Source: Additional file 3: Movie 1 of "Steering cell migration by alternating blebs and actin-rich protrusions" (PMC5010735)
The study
The authors transplant single mesendoderm progenitor cells into the lateral side of host zebrafish embryos during gastrulation (about 6-8 h post-fertilization), film them in 3D by two-photon microscopy, and ask how the protrusions they form relate to how they move.

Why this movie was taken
It shows an unperturbed (wild-type, control) transplanted cell beside the output of the authors' segmentation software, the Automated Protrusion Analyzer (APA). Left: fluorescence; green is Lifeact-GFP (filamentous actin). Red is plasma membrane (GPI-RFP) according to the caption, but the main text describes a cytoplasmic dextran dye for such movies. The white line appears to be the track of the cell's center of mass. Right: the same cell segmented by APA, which marks protrusions and the centers of mass of cell and protrusions; no color key is given. Clock in min:s, 00:00 to 43:42; frames in such movies were 10-25 s apart. Scale bar 10 µm.

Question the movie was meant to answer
What kinds of protrusions does a single migrating mesendoderm cell form, and where on the cell?

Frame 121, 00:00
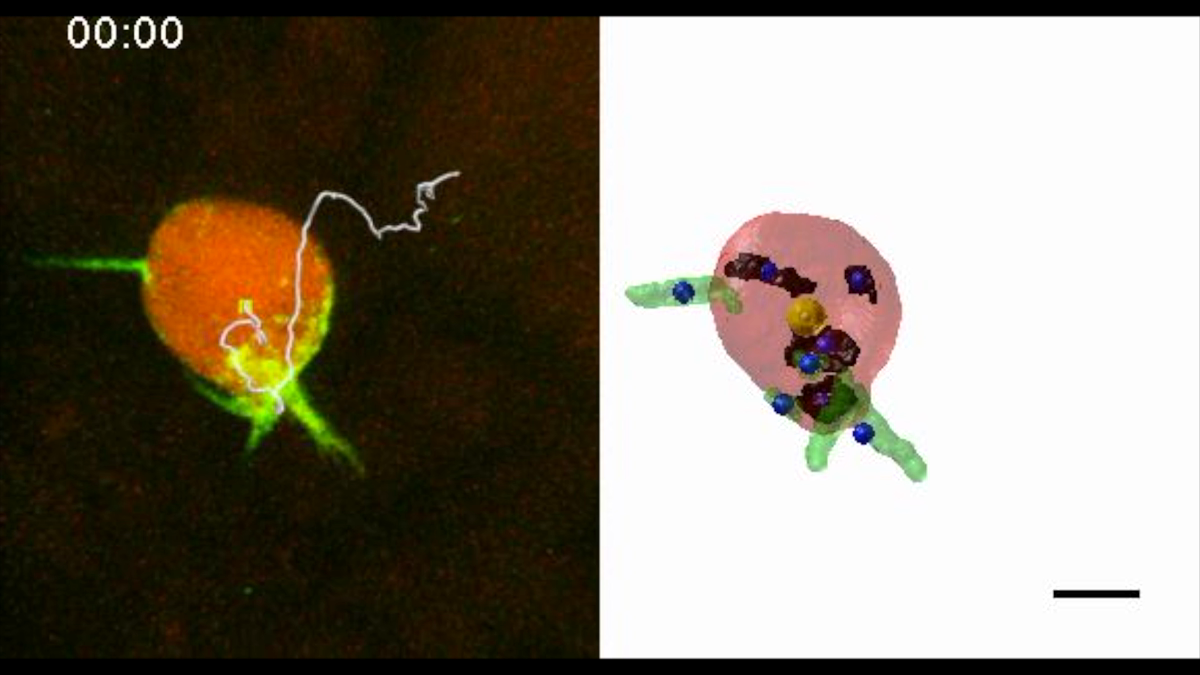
The cell is a mesendoderm progenitor, a precursor of mesoderm and endoderm, crawling alone among unlabelled host cells in a gastrulating embryo. In zebrafish, such cells are known to push out their edge in two ways [PMC2994655]. Actin polymerization drives filopodia or broader, lamellipodium-like extensions, while intracellular pressure inflates blebs, where membrane detaches from the cortex. Lifeact should separate them: actin-rich protrusions are filled with filaments, whereas a new bleb contains cytoplasm but little actin until a cortex reassembles. The movie asks which types this unperturbed cell uses, and where, as it moves.

At the start the cell is polarized in its actin. A rounded body about 22-25 µm across sends several Lifeact-rich protrusions from one tapered end, the longest roughly 10-12 µm, and F-actin is concentrated at their base and along the adjacent cortex. A separate thin, filopodium-like process of similar length, about 13 µm, extends from the flank, so protrusion is not confined to one pole. The second label fills the body, which fits the cytoplasmic dye better than a membrane marker. No clear bleb is evident; APA's dark patches cannot be assigned without a key. The tapered end may be the front, but one frame cannot exclude a retracting rear, and the track, already drawn in full, turns repeatedly.

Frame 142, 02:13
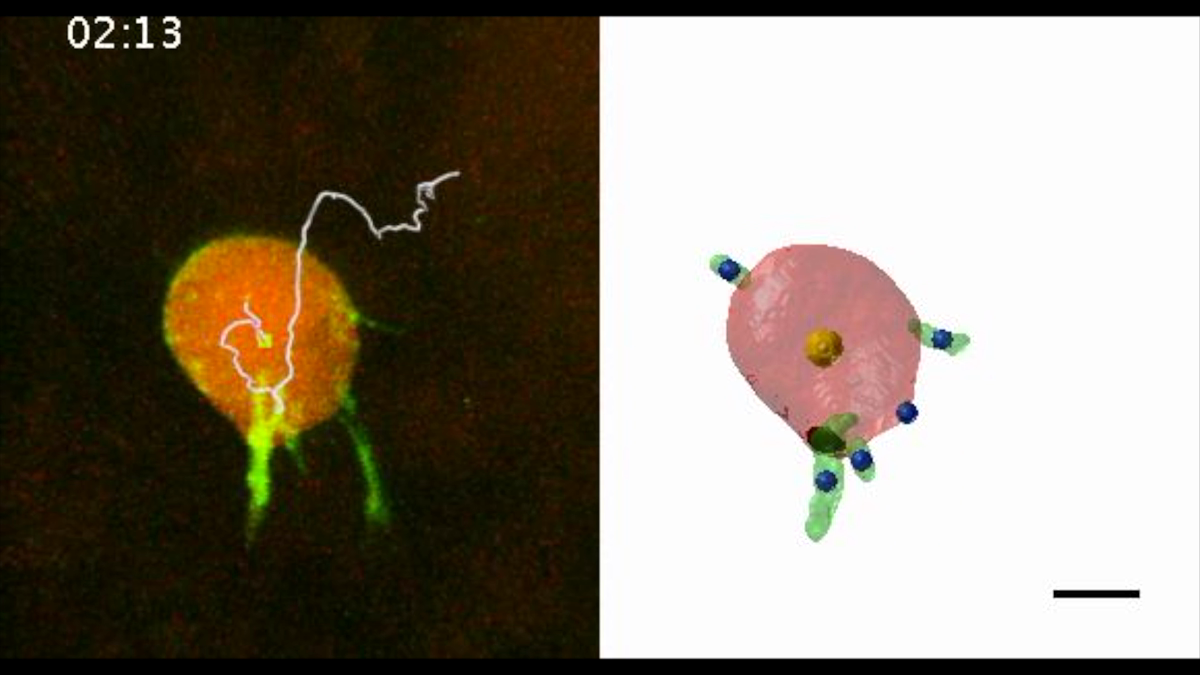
The cell is replacing one leading protrusion with another while it advances toward its tapered end. Its center of mass moves about 4-5 µm that way in just over 2 min, so this end is now best read as the front, though drift of the unlabelled host tissue could contribute.

The protrusion that was longest at the start first thickens and lengthens, then thins, separates at its base from its neighbour and loses Lifeact signal. That neighbour first splays into a branched tuft around 01:16, then consolidates into a single thick, actin-rich protrusion. By 02:13 an F-actin streak runs from it into the body, which tapers toward it. Probably actin assembly, and perhaps adhesion and traction, have shifted to it.

The flank filopodium withers within about a minute, and a short one appears on the opposite side. No bleb-like bulge appears. APA largely misses the dim older protrusion at 02:13, so its segmentation understates the front.

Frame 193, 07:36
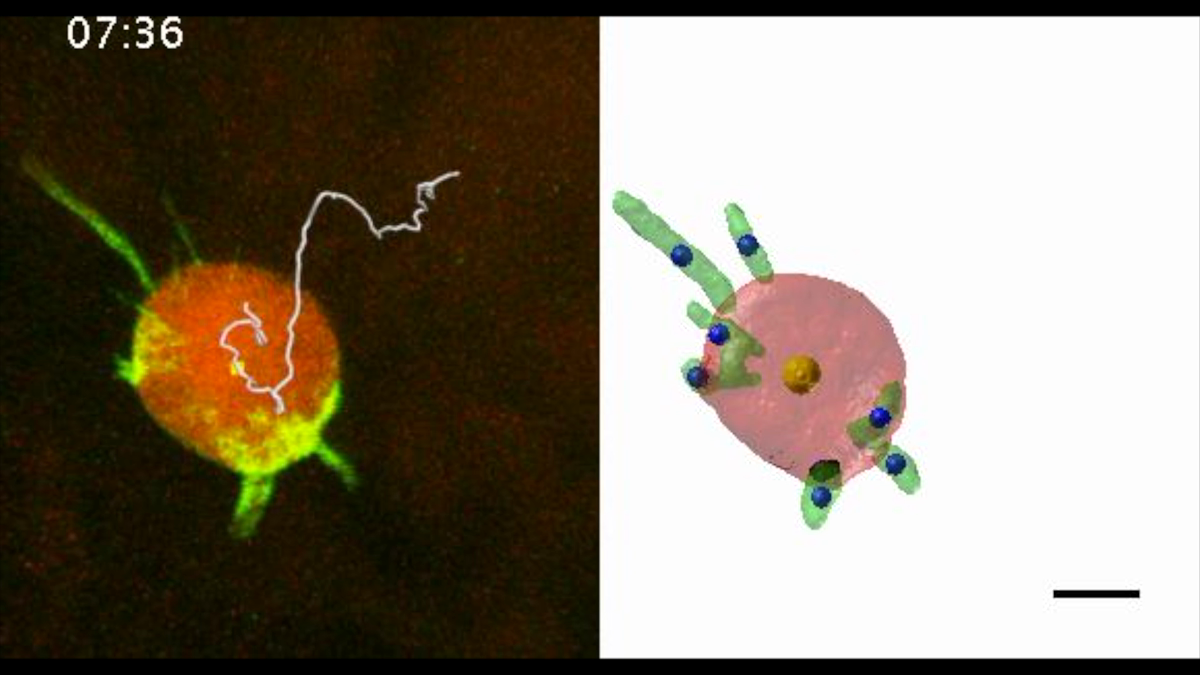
The cell loses its single front, explores in several directions and then rebuilds an actin-rich domain near the old one. From 02:32 to 03:10 its thick leading protrusion swings round until it lies along the flank, then disappears, and the body rounds up. Lifeact-rich patches spread over that flank and the cell face, reach the pole opposite the old front around 04:07, return along the flank by 06:39, and by 07:36 lie mainly at the former front, at the base of two short protrusions.

The center of mass drifts about 4 µm toward the patchy flank, then turns back toward the old front, for a net move of only 4-5 µm in over 5 min. Over these first minutes the movement tends to lead the F-actin by roughly a minute, so the patches may follow or stabilize a heading rather than start it. Rotation of the cell could also carry patches around.

Contrary to my last note, the dimmed older protrusion recovers. It shortens after 06:01 but still stands beside the new one at 07:36, long outlasting its thick neighbour. A long, thin process grows out of the patchy flank from about 05:42 and reaches just over 20 µm by 07:36, after the actin has left its base, so protrusion length alone does not predict direction. A brief, Lifeact-poor bulge opposite the patches at 03:29-03:48 is a possible bleb, and APA places a dark patch on it.

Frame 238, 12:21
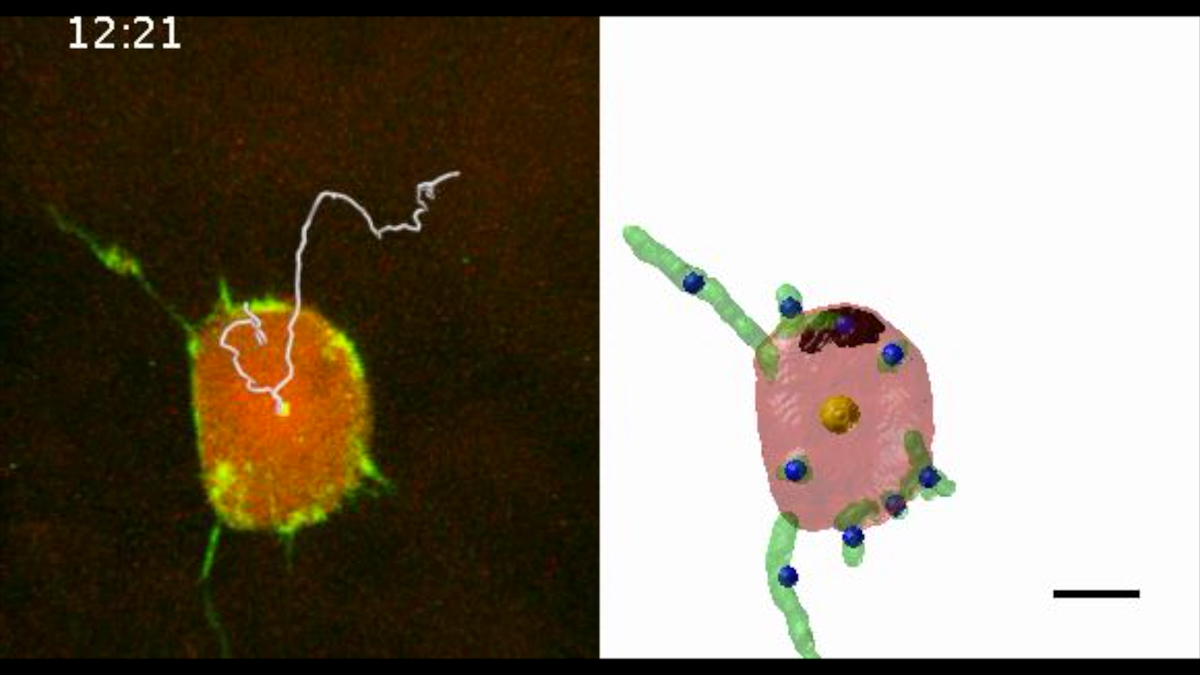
The cell rebuilds a front, advances behind it, then redistributes its actin. The leftover flank patch fades by about 09:11, leaving F-actin mainly at the old front, and the center of mass moves about 7 µm that way. This supports actin position as a better guide to direction than protrusion length, although tissue drift remains possible.

The front also changes form. One of its two protrusions lengthens, thins and forks, while around 10:46 the edge beside it becomes a broad, ruffled, spiky Lifeact-rich zone, probably more branched actin assembly. By 12:21 that zone has broken up, and Lifeact lines the flanks and former rear, where a short spike appears. The cell may be losing this polarity before the turn in its track.

The long process now trails. Its base is thin and a swelling containing both labels develops along it, so it may be acting as a tether or retraction fibre. APA detects it only intermittently, making its apparent loss unreliable.

At 09:30 and again at 11:43 the actin-poor flank bulges smoothly for a single frame, the second time by about 2 µm. Dye fills both bulges, Lifeact is sparse in them, and APA puts a dark patch on each. They are possible blebs, though neither membrane detachment nor cortex regrowth is resolved.

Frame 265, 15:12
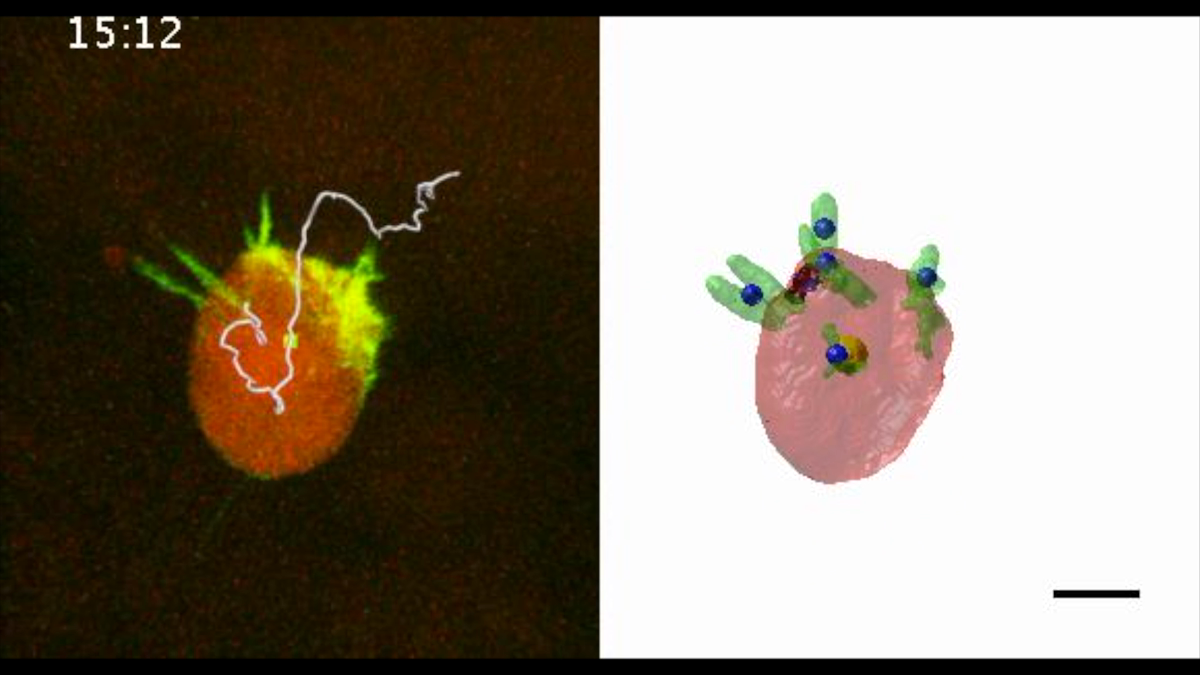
The cell reverses polarity and turns its former rear into a broad, actin-rich front. Lifeact thickens along one side of that end by 12:40, then spreads by 13:18 into a ruffled, spiky zone, while patches and filopodia at the old front fade, leaving a smooth rear with faint trailing strands. The center of mass moves about 8 µm toward the new front. It already edges that way, about 2 µm, before the zone is complete at 13:18, then speeds up to over 3 µm/min behind it. Actin reorganization therefore probably powers the run, but it cannot be shown to have started the reversal. Branched assembly and competition for polarity factors are plausible but not shown.

The long process shortens and leaves a dye-containing swelling behind, either shed or joined by an unseen thread. This remnant moves less than 2 µm while the cell advances more than 6 µm, weakening the tissue-drift explanation. The process base fans out at 14:15, then resolves into two thin filopodia, so sheet-like and finger-like forms interconvert. A small, smooth dome at 12:40 could be a bleb, although Lifeact lines much of it. APA reduces the broad ruffle to a few separate protrusions.

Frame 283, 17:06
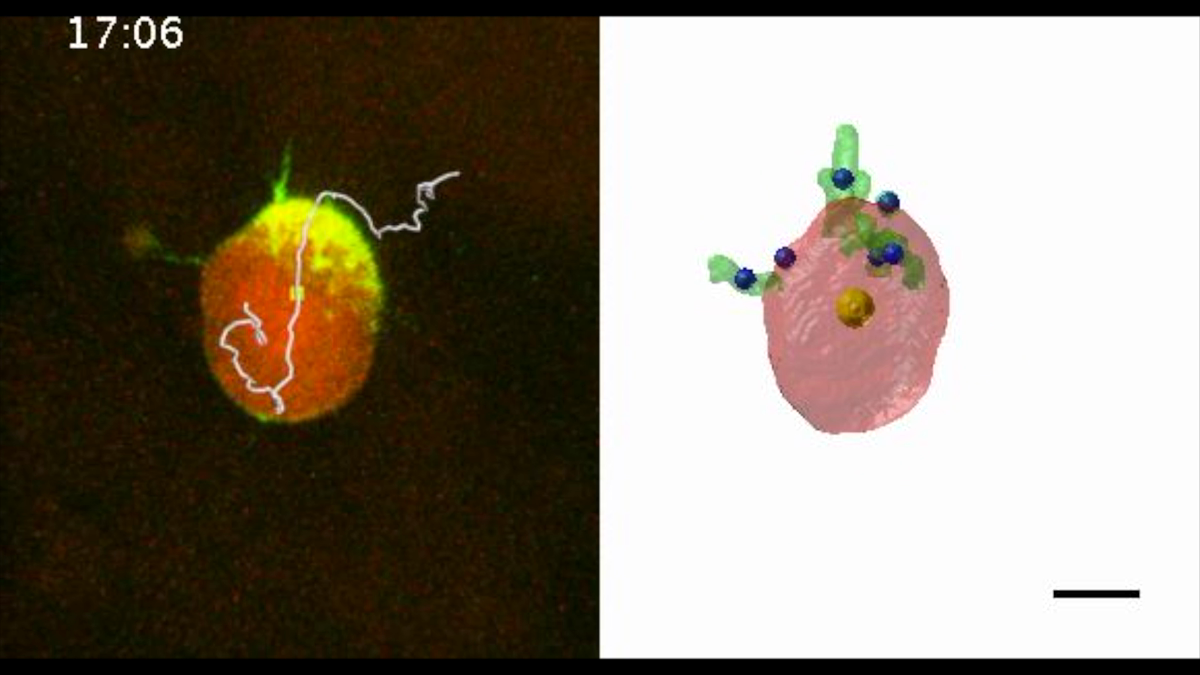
The cell consolidates its new front and advances persistently behind it, about 5-6 µm in just under 2 min and somewhat faster in the second half. Lifeact, initially offset along one side of the front, becomes centred on the leading pole by 16:28 as a compact, smoother-edged cap. The body nevertheless keeps a nearly straight course, so actin here seems to align with the motion rather than redirect it. Local assembly and disassembly could explain this, as could cortical flow or slight cell rotation.

Spikes on the side grow until about 16:09, then fade as F-actin leaves that region. At the front, several filopodia reduce to one, about 6-7 µm long, probably not the one that was longest at 15:50. Lifeact fills the cap, arguing against a fresh bleb.

The dye-containing swelling now shifts 3-4 µm, partly toward the cell, with a Lifeact-positive thread reaching it. It is therefore probably still tethered, contrary to the shed-remnant option, though its movement makes local tissue drift harder to dismiss.

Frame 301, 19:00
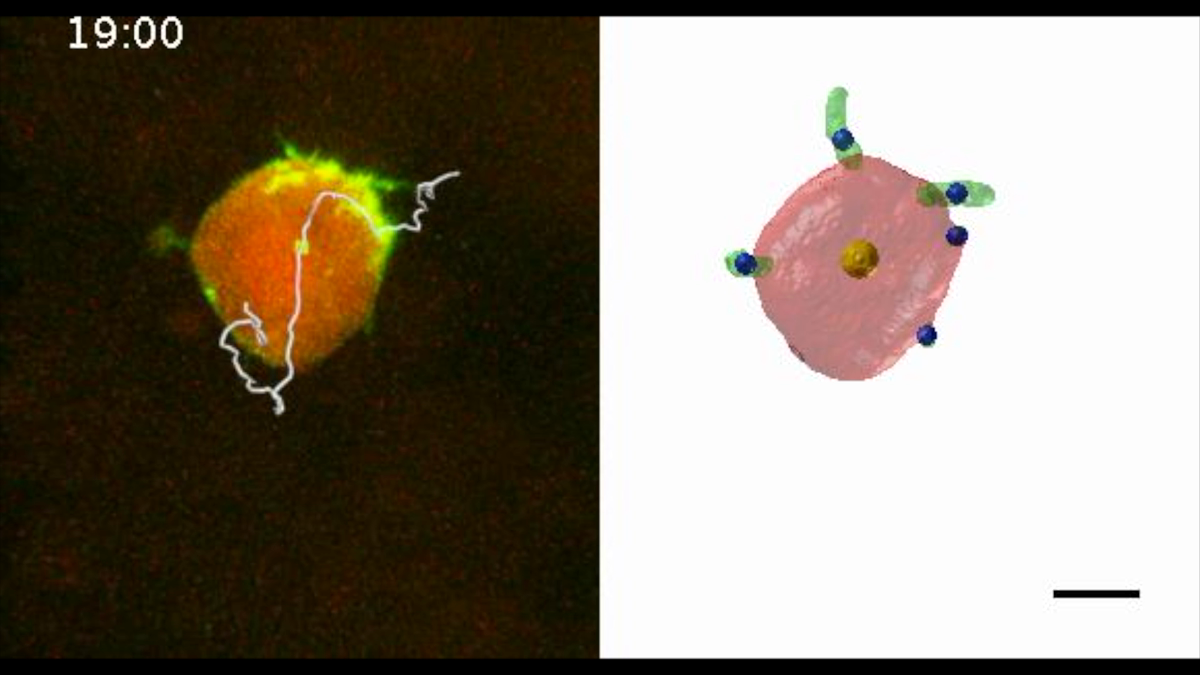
The cell keeps migrating the same way, about 5-6 µm in just under 2 min, while its F-actin shifts within the front. Lifeact thins at the leading pole and concentrates on one flank by 18:03, then spreads back across the pole by 19:00 as a spiky, broken band. The cell therefore does not turn at once toward its strongest actin, so my actin-as-direction rule needs loosening. The drawn track later bends toward this flank, so the shift may prepare a turn. Local assembly and disassembly, or slight rotation, could explain it.

The leading filopodium shortens largely because the body advances faster than its tip, perhaps because the tip is anchored. Another protrusion, about 5-6 µm long, grows from the actin-rich flank by 18:41, while smaller spikes appear farther back. The actin-poor leading edge shows no distinct bulge, so no bleb can be claimed.

The body widens and tapers toward the tether as the swelling draws closer, shortening the gap from roughly 7 to 3 µm, probably by retraction under tension.

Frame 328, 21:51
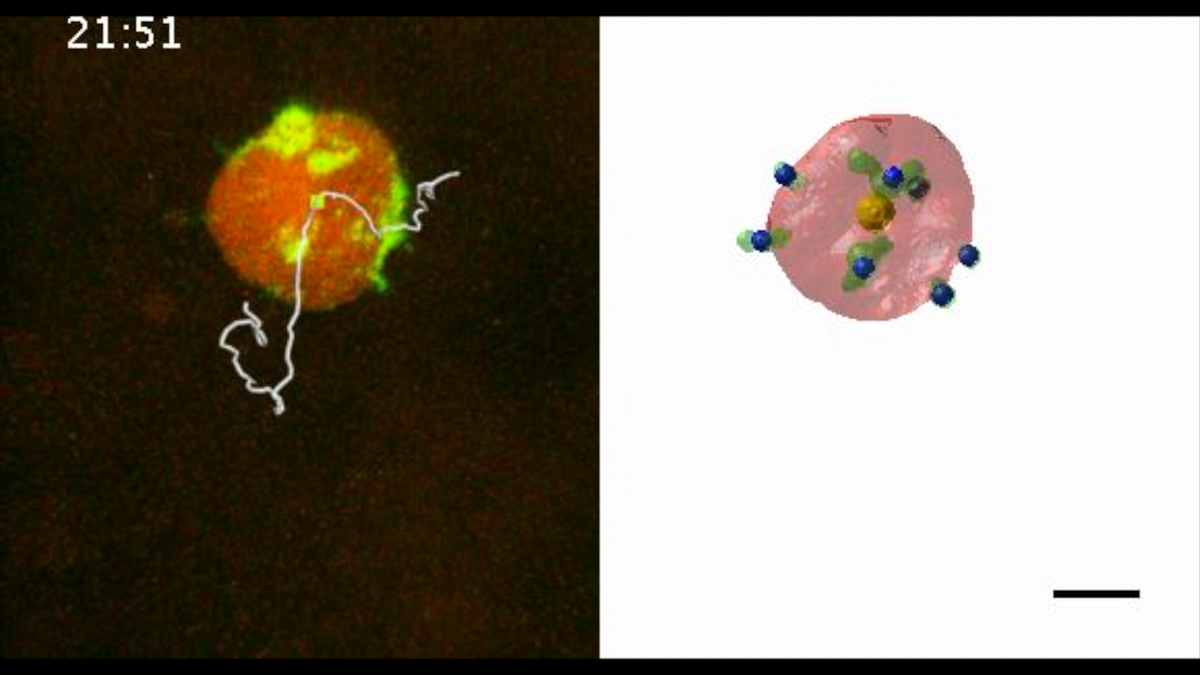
The cell now appears to switch partly from actin-filled protrusions to blebs. At 19:19, with F-actin massed in the front cap and forward movement paused, the rear swells into a smooth, dye-filled, Lifeact-poor bulge; by 19:57 it is gone and a thin Lifeact-positive process marks the rear. At 21:13 a similar dome projects from the front beside dense actin patches. By 21:51 the body has rounded out around it, so its volume was probably incorporated rather than simply withdrawn. Locally weakened cortex under myosin-generated pressure would explain both, though neither detachment nor myosin is shown. Both coincide with dark APA patches, which probably mark blebs.

Meanwhile the cap thins by 20:16, and Lifeact reappears at 20:54 as scattered clusters across the cell face that coalesce into fewer patches. The cell still advances about 5 µm, so movement continues without a compact cap. A spiky actin band strengthens along the flank toward the coming bend in the track, consistent with a turn being prepared. The flank filopodium disappears and the tether fades.

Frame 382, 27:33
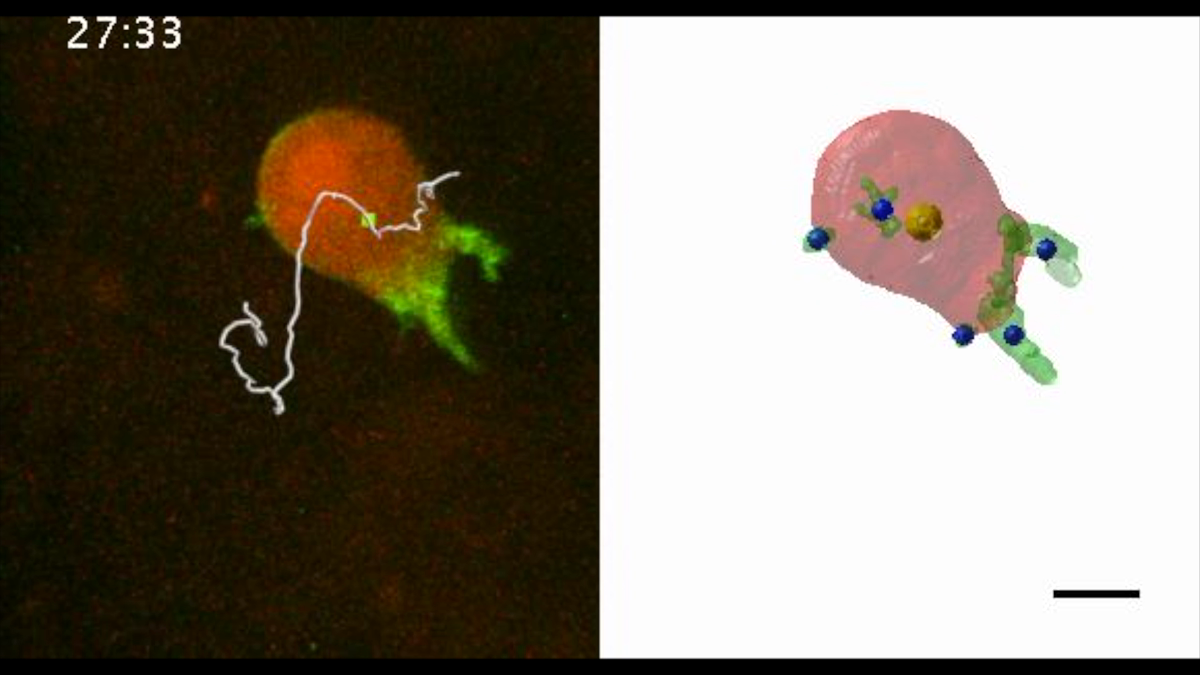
The cell completes the expected turn by gathering actin on its flank before moving that way. By 22:48 the scattered Lifeact patches have mostly faded as the flank band thickens into a crescent. By 23:45 the crescent narrows to a ruffled tuft, which resolves by 25:39 into two actin-rich prongs, each roughly 8-10 µm long. The center of mass barely advances until 24:42, then moves about 5 µm toward them as the body tapers. This delay supports actin setting up the turn, and the stretched shape suggests that anchored prongs pull on the body, though adhesion and force are not shown.

The prongs behave differently: by 27:33 one is hooked and dimmer at its base while the other remains straight, so the cell may be selecting one.

The bleb-like phase proves brief, with no distinct dome seen here. APA's dark patches nevertheless recur, even over the Lifeact-rich front at 23:45, so my reading of them as blebs is less secure, though blebs facing the viewer could be hidden.

